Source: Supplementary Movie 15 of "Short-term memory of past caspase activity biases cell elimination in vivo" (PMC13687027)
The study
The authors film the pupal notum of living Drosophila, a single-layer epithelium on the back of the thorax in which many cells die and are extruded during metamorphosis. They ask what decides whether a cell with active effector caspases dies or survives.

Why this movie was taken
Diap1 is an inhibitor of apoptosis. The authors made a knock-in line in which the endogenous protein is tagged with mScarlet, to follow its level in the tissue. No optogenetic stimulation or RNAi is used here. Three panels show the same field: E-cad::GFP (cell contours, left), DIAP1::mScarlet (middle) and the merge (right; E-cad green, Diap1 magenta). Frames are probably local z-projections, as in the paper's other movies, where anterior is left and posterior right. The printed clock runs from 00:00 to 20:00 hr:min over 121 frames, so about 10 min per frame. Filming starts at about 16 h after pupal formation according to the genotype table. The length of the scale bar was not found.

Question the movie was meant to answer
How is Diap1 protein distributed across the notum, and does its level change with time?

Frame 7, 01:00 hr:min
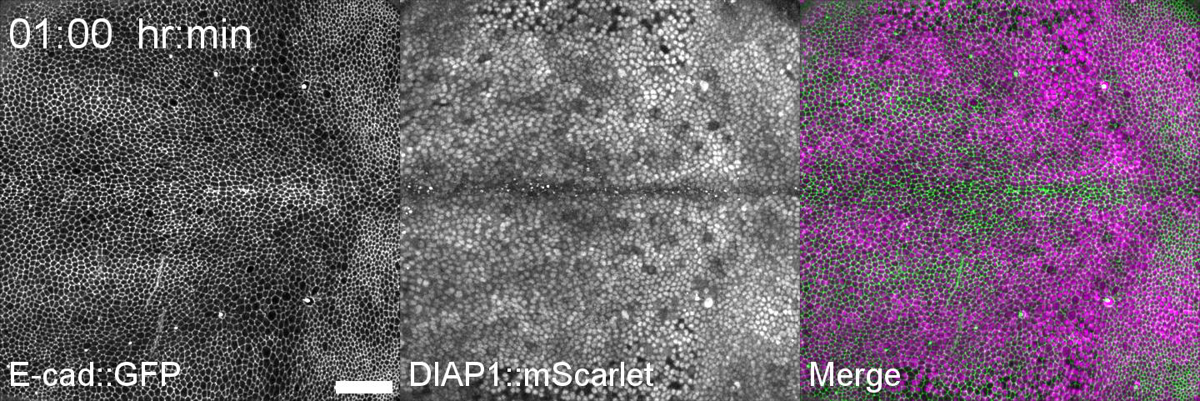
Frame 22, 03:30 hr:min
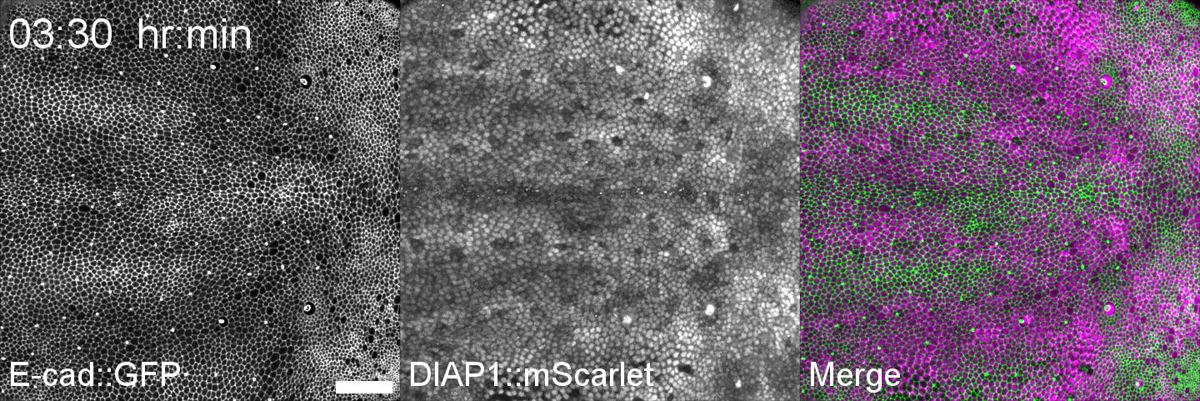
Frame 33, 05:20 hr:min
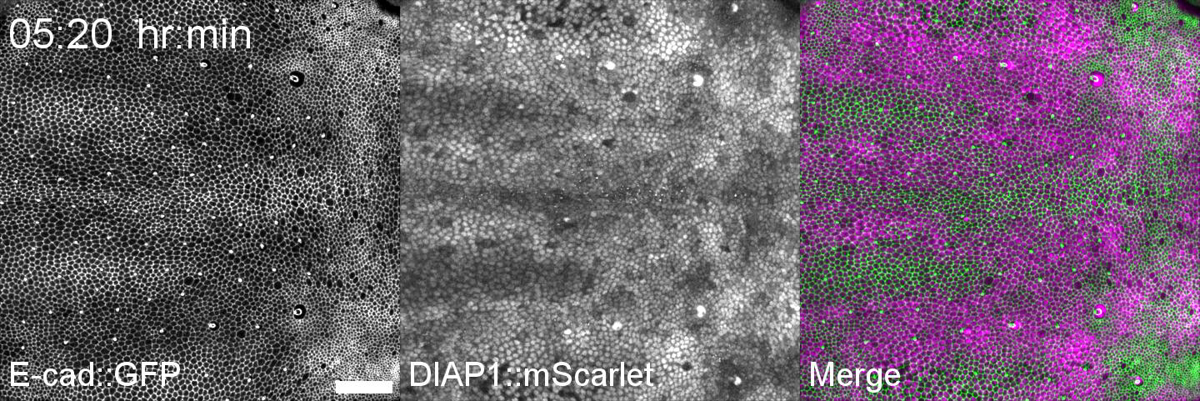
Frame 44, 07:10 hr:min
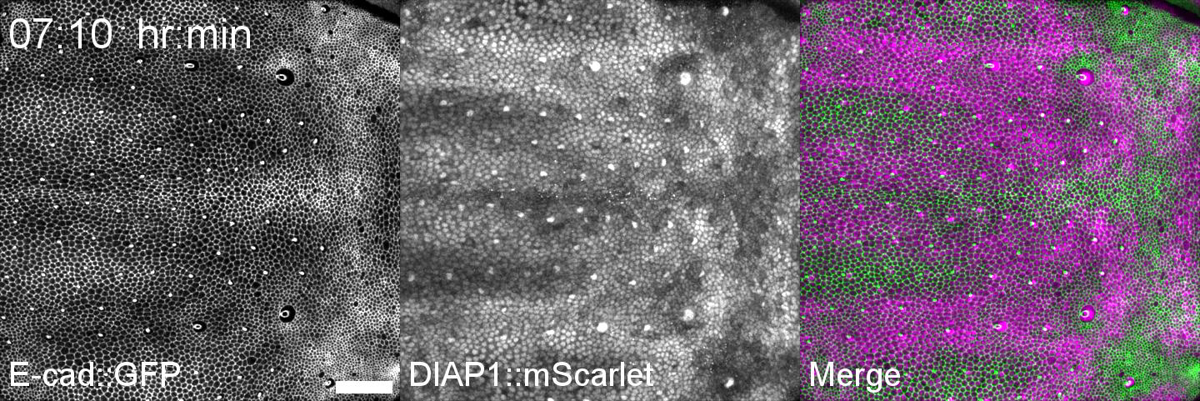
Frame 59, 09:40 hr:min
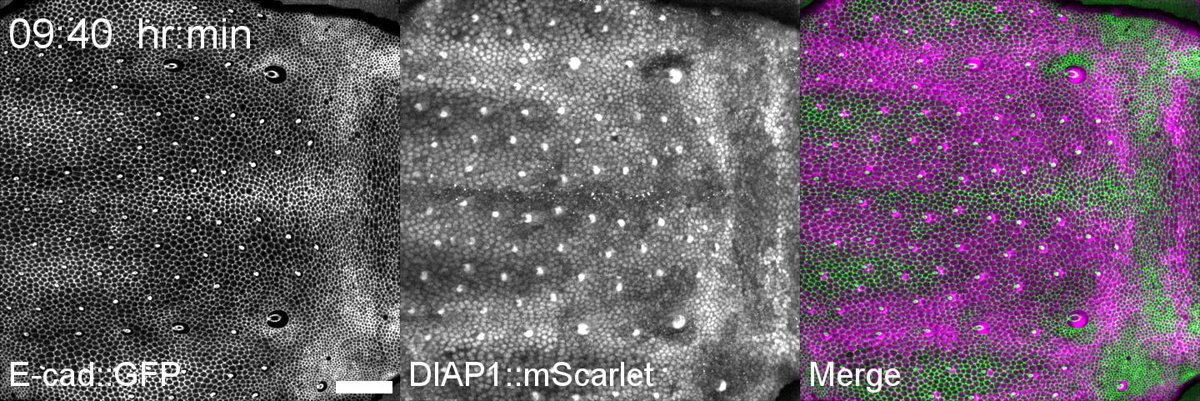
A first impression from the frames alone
Bristle lineages go from below-neighbour to far-above-neighbour Diap1, whatever the regional level. Frames: isolated Diap1-poor cells and small groups (about 01:40-03:30) match most of the small E-cadherin-rich apices (25 of 30 in the notes). They lose their contrast by about 05:00, and from about 05:20 to 09:40 spaced, very Diap1-rich cells appear at these organs, even in the poor bands. Established: bristle precursors tune Diap1 turnover for non-apoptotic caspase use, so a low phase is not wholly new. Inference: the endogenous protein shows a two-phase programme, a weak brake during precursor divisions and a strong brake during differentiation. The size of the reversal and its independence from regional level are not explained by the background.

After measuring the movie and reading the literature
Bristle organs gain Diap1; early dip nonspecific
In one fly pupa, 59 of 70 tracked bristle organs came to hold far more of the death inhibitor Diap1 than the surrounding skin, but the weaker dip a few hours earlier reached only about a quarter to a half of them and also appeared with an unrelated fluorescent reporter.

Limits first. This is one pupa; no uniform mScarlet, full stack or cell-type marker exists; the late rise did not repeat in the one other Diap1 movie opened; and regional independence could not be tested because bright organs are clipped.

Bristle organs arise from single precursors that divide early in this movie and then differentiate. The reader proposed that Diap1 there goes from below to far above neighbours: a weak, then a strong, brake on caspases.

I chose 70 organs by E-cadherin apex alone, blind to Diap1, and followed them backward beside 500 random sites. Tracks are dependable from about frame 20, poor before 16.

The late rise is clear: 59 of 70 organs exceed the random 95th percentile. Peak over background climbs from 1.31 at 05:00 to 2.16 at 10:00, median onset near 06:50. The bright cell lies just posterior to the apex. Two cell-filling reporters in sister movies do not brighten: GstD-GFP stays near 0.6-0.7 and GC3Ai sinks from 0.87 to 0.56. They are imperfect references. Movie 16 keeps dark spots and has almost no bright ones; depth and stage are unmatched, so it neither supports nor refutes.

The early dip is weaker than claimed. Organs are darker as a group (0.67 against 0.785), but only 23 of 70 individually, and 19 of 70 are both low early and high late. A sustained dip occurs in 33 of 70 against 19% of random sites. GC3Ai shows the same dip at matching times, with similar counts, so the dip is not shown to be about Diap1. The simplest reading, inferred, is that organs with pinprick apices contribute little cytoplasm to the projected slab. Against that reading, Proteoflux showed no early dip (0.97-1.04), and some dips are long and deep, so a real fall in some organs remains possible. Dip depth does not predict later brightness.

The relation to region is unresolved: contrast falls strongly with background (rho -0.92), and absolute peaks look alike only on a clipped display.

The paper pictures the bright organs in Supplementary Fig. 6A without comment and excludes precursors from its analysis. Temporal control of DIAP1 in this lineage is the subject of Koto et al. 2009, which is closed to me. What stands is a counted late rise of endogenous Diap1 in bristle organs, a likely case of known biology. The 'weak then strong brake' is not established; caspase function was not measured.

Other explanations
1. True low-then-high Diap1 programme in each lineage: about 25%. For: tracks join a dark patch to a bright cell in individual organs; some dips last hours; temporal control of DIAP1 in this lineage is the title claim of Koto 2009. Against: only 19/70 organs meet both criteria; no dip-rise correlation; same early dip with GC3Ai.
2. Mitotic rounding as main cause of the dip: about 10%. For: precursor divisions fall in this window (established knowledge). Against: 1-8 detected large round E-cad cells per frame, coinciding with 0-3% of dark patches, not strongly Diap1-poor to frame 25 (0.76-0.94); many dips outlast a mitosis. Divisions of precursors under a tiny apex untested.
3. Late brightness is a cell moving into the maximum projection: about 20%. For: offset slab projection; Movie 16 lacks bright spots. Against: GC3Ai and GstD-GFP do not brighten.
4. Bleaching or display scaling: rejected for the rise; same-frame local ratio, random sites stay 1.27-1.32. Display clipping does undermine the regional test.
5. Different lineages early and late: unlikely from about frame 20-22, when about three quarters of tracks sit on a strong punctum; untestable before frame 16.

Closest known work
Nearest opened: PMC13687027, the source paper: same movie; its figure shows the bright organs. New beyond it: tracking, counts, time course and reporter comparison.
Nearest by subject, NOT readable: Koto, Kuranaga and Miura 2009, J Cell Biol 187:219, 'Temporal regulation of Drosophila IAP1 determines caspase functions in sensory organ development' (PMC2768825, not in the open collection). By title, by how authors and reviewer cite it, and from memory of its abstract (a lead, not a test), it reports DIAP1 changing with cell type and maturity in this lineage with a turnover probe. Same: lineage, protein, temporal control. Left as new at most: endogenous knock-in, many organs; whether Koto shows the same order is unchecked.
PMC5087637 (opened): IKKepsilon in bristle growth; no Diap1 level in passages returned.
PMC6739336 (opened): Diap1 dosage changes bristle number in wing disc; no pupal time course.
PMC3997007 (opened): review; local DIAP1 degradation in neuron pruning, no bristle Diap1 in passages returned.

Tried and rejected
Selecting organs on late Diap1 (53 organs) replaced by E-cad-only selection. Pure flow drifted 2-5 px from the snapped track before about frame 31. Unsaturated regional test, including the merge panel's red channel: too few unsaturated organs, 1-10 bright ones per frame. Repeat with random sites not kept away from organs: late threshold contaminated, 24/68. TRE-RFP near zero over most of the tissue. Proteoflux 0.97-1.04 at frames 15-45, then signal gone: it shows no early organ dip, which counts against a purely geometric dip, though it is from another stage-matched pupa with a heat-shock pulse and few organs (23-43). Movie 16 macrochaete holes: one hit, no conclusion. Koto 2009: wrong id, right id closed.

